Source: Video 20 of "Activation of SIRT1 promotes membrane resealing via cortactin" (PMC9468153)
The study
The authors injure the plasma membrane of cultured cells and isolated mouse muscle fibres with a laser, film the response, and test the roles of the deacetylase SIRT1, the actin-binding protein cortactin and the drug resveratrol.

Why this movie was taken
It belongs to a pair comparing C2C12 mouse myoblasts treated for 48 h with control siRNA or cortactin siRNA. From the order of the videos this is most likely the control siRNA movie, but the file does not say so. Green is FM 1-43, a membrane-impermeable dye in the medium; its fluorescence inside a cell is used to measure dye influx. A 405 nm laser hits a 1 µm × 1 µm area, 15 times over about 20 s, at a concave cell edge not touching other cells. Single confocal view, 100× objective. By the methods, images are taken every 5 s for 20 s before injury, during or just after it, and every 5 s for 4 min afterwards. No clock or scale bar is visible.

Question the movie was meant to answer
After a laser injury, does FM 1-43 signal in the targeted cell change, where, and over what time?

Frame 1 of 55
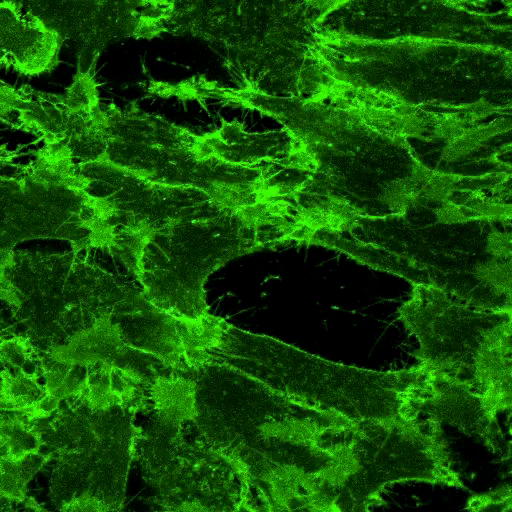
These C2C12 myoblasts form a nearly confluent sheet, each cell sealed by a plasma membrane that keeps millimolar calcium outside and a sub-micromolar level inside. FM 1-43 inserts into the outer leaflet and fluoresces strongly only in lipid, but its charged head keeps it from crossing an intact bilayer. The dye therefore outlines cell margins, filopodia and zones where neighbouring cells overlap or fold their membranes, while the broad cell bodies stay dim and the cell-free gaps stay dark. Thin membrane strands lying in the large gap are probably filopodia, retraction fibres or fragments left by moving cells. Scattered puncta over the cell bodies could be dye taken up by endocytosis or small surface folds.

The laser will open a hole at a concave free edge; the smooth edges bordering the large gap are plausible sites. Dye entering there should light up internal membranes such as the ER, and its rise should slow once the hole closes. In other work, calcium entry drives this closure through annexins, vesicle fusion and cortical actin remodelling, the step where cortactin could act.

No cell yet shows a localized internal flare of dye, so the membranes appear intact, consistent with the pre-injury baseline.

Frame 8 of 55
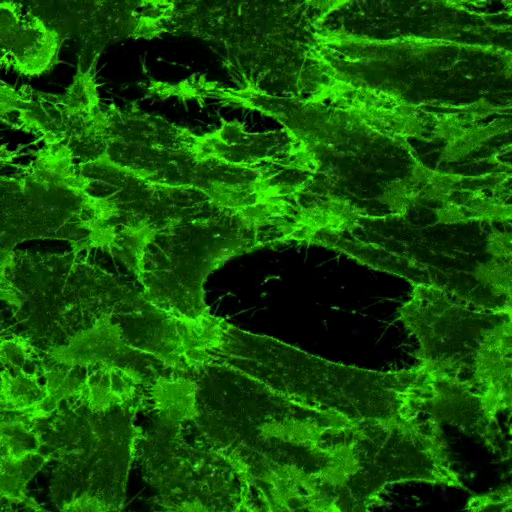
The laser has probably just breached the myoblast at the upper-left concave border of the large gap, and FM 1-43 is beginning to get in. The cell first loses signal in a small patch just inside this edge (frame 6), most likely because the 405 nm pulses bleached the dye in its surface membrane. Within the next two frames the cytoplasm between that patch and the edge becomes hazily brighter than at baseline. Dye replacing bleached molecules should only restore the original level, so the excess points to dye passing through a hole and binding internal membranes such as the ER, although added or folded surface membrane could contribute.

The signal stays close to the edge, probably because these membranes capture dye near the entry point. The rest of the cell and its neighbours stay near baseline, and the cell edge has not retracted. Calcium should be entering by the same route and triggering repair, but the signal is still rising, so nothing yet shows closure.

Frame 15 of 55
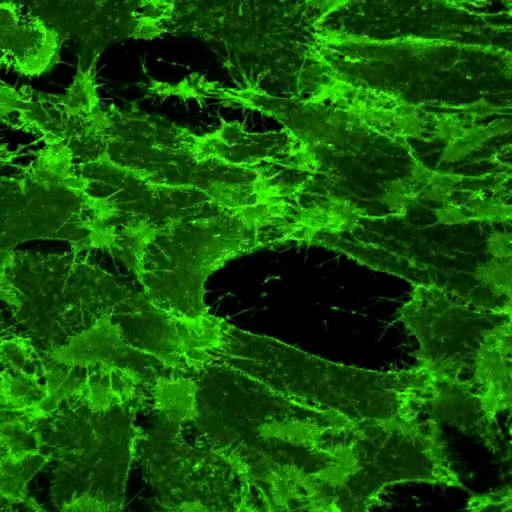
The wounded myoblast now takes up FM 1-43 at its fastest, and the dye spreads from the injured border deep into the cell. Over about 35 s at the stated interval the haze extends from the concave edge towards the far margin, and the dim patch fills in. The cytoplasm nearest the wound gains about five times as much signal as the cytoplasm near the far margin, which has only begun to brighten. That graded profile is what an entry point at the edge predicts, with dye hopping between internal membranes or moving along the continuous ER. Such spread could continue after the hole has closed, but gain this large across the cell makes it likely that dye is still coming in.

A bright, granular band thickens along the injured edge. In control C2C12 cells of an earlier study, vesicles gathered under the injured membrane and fused into a patch (PMC6594621), and this band could be the same process, although FM 1-43 would equally mark folded surface membrane or dye-filled ER beside the hole. Neighbouring cell bodies brighten too, but far less, so field-wide dye uptake or a focus shift explains only a small part of the rise. The edge neither blebs nor retracts, so the damage stays local while influx goes on.

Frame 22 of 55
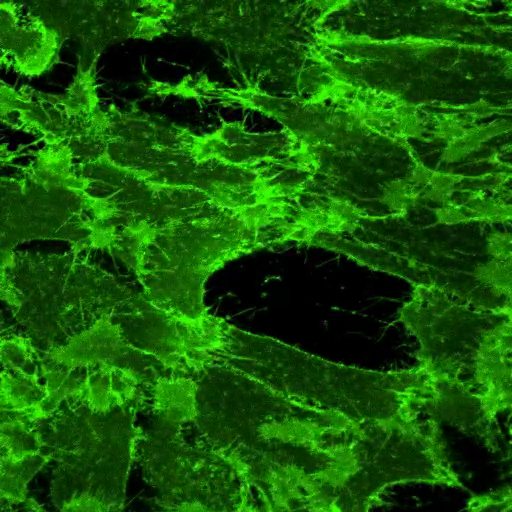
The wounded myoblast keeps gaining FM 1-43, at about half the previous rate across the injured part of the cell, and the dye is now reaching its far side. Over these roughly 35 s the cytoplasm nearest the wound slows sharply, while the cytoplasm near the far margin gains almost as much as the wound side, so the haze becomes more even. Entry through a shrinking hole, with dye already inside redistributing among internal membranes, would produce this pattern. Filling of binding sites close to the wound would also slow the local rise, so the change supports partial closure without showing it. The cell still brightens several times faster than its neighbours, which argues against a fully sealed membrane.

The injured border is also active: its brightest part roughly doubles in area. The cell is probably adding or folding membrane beneath the wound, but FM 1-43 cannot show actin or cortactin, and dye bound to organelles next to the hole would add to the band. The border holds its shape and the neighbouring cells keep their filopodia, so the injury remains confined to one cell.

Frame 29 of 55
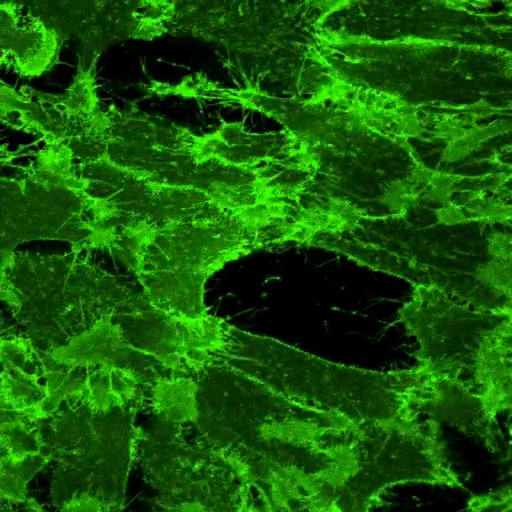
The wounded myoblast has not stopped gaining FM 1-43: its rise is slower again but continues through the whole cell. Over these roughly 35 s the cytoplasm near the far margin gains as much as the cytoplasm nearest the wound, while neighbouring cell bodies change by only a small fraction of that. The gradient away from the wound is levelling, as expected when dye spreads along connected internal membranes. Redistribution alone should lower the signal near the wound as the far side fills, yet both rise, so new dye is probably still arriving. The source could be a smaller residual hole. It could also be internalized surface membrane, since in other muscle cells injury triggers endocytosis that carries lesions inward (PMC3776555).

The granular band on the upper part of the injured border again becomes brighter and thicker, growing more than the slight brightening of other margins can explain. The cell is probably stacking membrane there through vesicle fusion, folding or ruffling, steps that elsewhere depend on calcium and cortical actin. The border neither retracts nor blebs, so the cortex still supports the cell's shape.

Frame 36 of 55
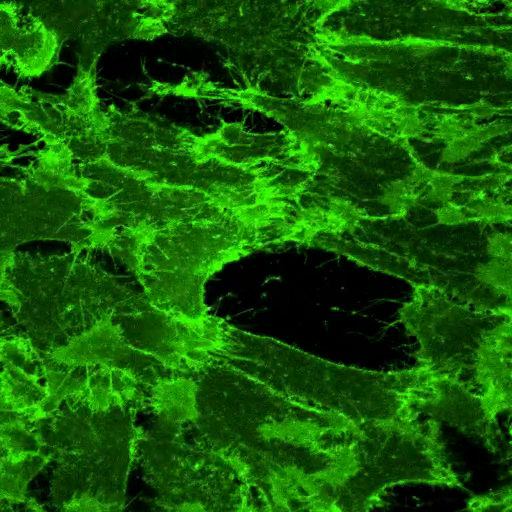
The wounded myoblast settles into a slow, steady gain of FM 1-43, at roughly a fifth of its fastest rate. The increase over these 35 s is small to the eye but well above the flicker between images, it is spread over the whole cell, and it is several times larger than in neighbouring cell bodies. Most of the influx is therefore over, which fits a hole that has largely closed. A slow leak or continuing uptake of dyed surface membrane by endocytosis could supply the rest, and the dye cannot separate them. In other myoblast studies a true plateau is taken as the sign of successful repair (PMC7432481), and this cell has not reached one yet.

The band along the upper part of the injured border remains thick and becomes more continuous. Folded or added membrane is probably being retained and slowly built up there, but ordinary ruffling would look similar, and the dye cannot show whether cortactin or actin supports it. The border keeps its curve and the surrounding cells keep their contacts, so I see no sign of delayed collapse or spreading damage.

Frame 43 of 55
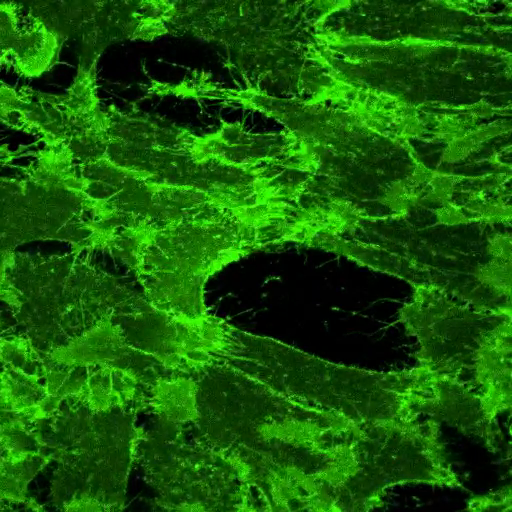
The wounded myoblast continues its slow gain of FM 1-43 without levelling off: over these roughly 35 s it brightens about as much as in the interval before, while most neighbouring cell bodies gain far less. The extra signal appears throughout the cell and most clearly in the part furthest along the curved end of the gap, so dye is still reaching its more remote membranes. A small residual leak would do this. So would endocytosis of dyed surface membrane, which in other wounded cells follows resealing and takes place near the wound (PMC11672324). A wide-open hole is unlikely, because the rate has fallen so far from its peak.

The injured border is still slowly remodelling. The band on the upper part of the curve becomes broader and more compact, and the edge there creeps very slightly into the gap, as a membrane patch filling the wound would. Actin-driven ruffling could do the same: a stretch of the gap's border well away from the wound also brightens during this interval, and the cells around the smaller gap keep rearranging their fine protrusions. Part of the border's change may therefore be ordinary edge activity.

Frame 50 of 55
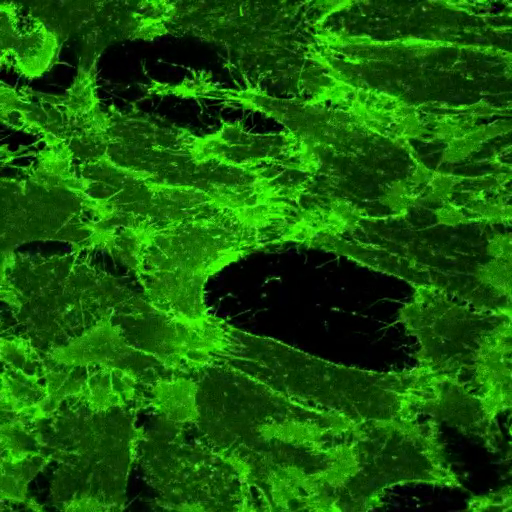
The wounded myoblast still accumulates FM 1-43 slowly, more than 3.5 minutes after the first sign of injury at the stated interval. Over these roughly 35 s its cytoplasm gains about as little as in the last two intervals, yet still several times more than most neighbouring cell bodies. The cell has therefore limited the influx strongly without bringing the dye signal to a stop. A slow leak, late endocytosis of dyed membrane and gradual binding in remote organelles are all possible.

The band on the upper part of the injured border looks denser and smoother, with its brightest parts close to the display limit, so further thickening would be partly hidden. The cell is probably retaining and still adding folded or fused membrane there rather than clearing it by endocytosis or shedding, though ruffling could maintain the same band.

Neighbouring cells keep shifting their fine protrusions around the smaller gap. Small dark openings along the wounded cell's far margin, already present in earlier intervals, persist between the protrusions at the cell contacts; no local dye flare accompanies them to suggest new damage.

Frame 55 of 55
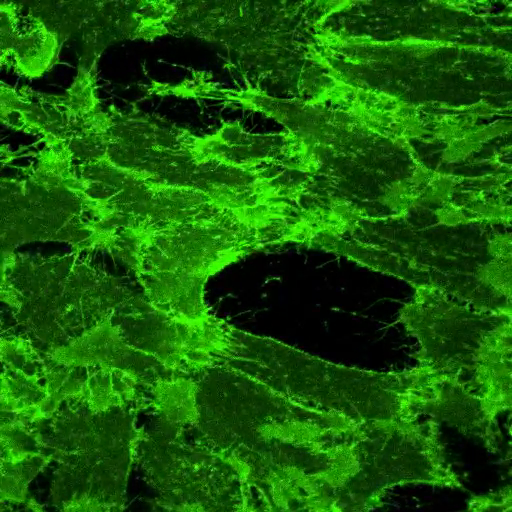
The wounded myoblast ends the recording still gaining a little FM 1-43: over these last 25 s or so its cytoplasm brightens slightly, at the slow pace of the preceding intervals, while most neighbouring cell bodies are nearly steady. The thick band on the upper injured border keeps its outline and now grows very little, so membrane gathering there may be nearly complete, although its brightest parts are close to the display limit.

Over the whole movie, dye signal rose first just inside the injured edge, swept through the cytoplasm to the far margin over roughly 100 s, slowed several-fold, and then kept creeping up until about 4 min without a plateau. The displayed signal in the cell body, away from the band, nearly doubled. That course fits a small hole that mostly closed early, with a residual leak or uptake of dyed surface membrane afterwards; complete resealing is not shown. The cell kept its edge and its contacts, so the damage stayed local. This movie alone cannot show whether cortactin contributed; that needs the paired movie and measured dye curves from many cells.

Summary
These C2C12 myoblasts rely on an intact plasma membrane to exclude calcium and FM 1-43, a dye that fluoresces when it binds lipid. At baseline the dye marks surface membrane and the cell bodies stay dim. Around frame 6, the myoblast at the concave border of the large gap loses signal in a small patch, probably bleached by the laser. By frame 8 the cytoplasm beside it brightens, consistent with dye entering through a hole and binding internal membranes. The rise is steepest between frames 8 and 15, and the dye front moves inward, reaching half of its final rise at about frame 11 beside the wound and frame 26 near the far margin. The rate halves by frame 22 and falls to about a fifth of its peak by frame 36, but the cell keeps gaining dye to frame 55.

Meanwhile the injured border accumulates a thick, dye-rich band. In control C2C12 cells of an earlier study, vesicles gathered and fused into a convex patch at the wound (PMC6594621); the band fits that, but its vesicles, actin and annexins are not labelled here. The cell keeps its shape and contacts, so it probably closed most of the hole. Times assume 5 s per frame, and the laser pulses may have begun up to 20 s before frame 6.

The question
Yes, FM 1-43 signal rises in the targeted cell. It starts just inside the injured edge (frames 6–8) and spreads through the cytoplasm. In the cell body away from the band, displayed signal is about 27% above baseline at frame 15 (45 s after the first sign), 60% at frame 29 (115 s) and 88% at frame 55 (245 s). It slows but never plateaus. Neighbouring cell bodies rise by only about 5–20% in most cases, and less than 40% in the dimmest, so the late gain belongs mainly to the wounded cell. The movie answers location and timing, but the absolute amount of dye is uncertain: displayed brightness may not be proportional to dye, and the band mixes surface membrane with influx. In other myoblast work a plateau is the criterion for successful repair (PMC7432481), so complete resealing is not demonstrated. The movie cannot test cortactin's role without its pair and measured curves.

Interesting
First, the injured border keeps gaining dye-rich membrane after the fast cytoplasmic rise slows (frames 15, 29, 43, 50), and its edge creeps slightly into the gap. The cell may be building a patch by exocytosis, folding or actin-driven ruffling. I am confident of the band, unsure of its cause, because other stretches of border also ruffle. Imaging F-actin and a membrane-anchored reporter together, with uninjured edges as controls, would test it.

Second, the wounded cell goes on gaining dye several times faster than its neighbours for the last two minutes. A slow leak could do this; so could endocytosis after wounding, which other cells use to remove lesions or restore membrane balance (PMC3776555, PMC11672324). I am confident of the late gain, unsure of its source. Adding a second impermeant dye late, or washing FM 1-43 out after two minutes, would separate a leak from trapped and internalized dye.

Third, uninjured myoblasts brighten mildly, mostly between frames 1 and 29. They may take up dye by endocytosis, possibly stimulated by signals from the wounded cell, though continuing dye equilibration or focus drift could mimic this. Confidence is low; unwounded time-lapses, endocytosis inhibitors and blocking ATP signalling would separate these.

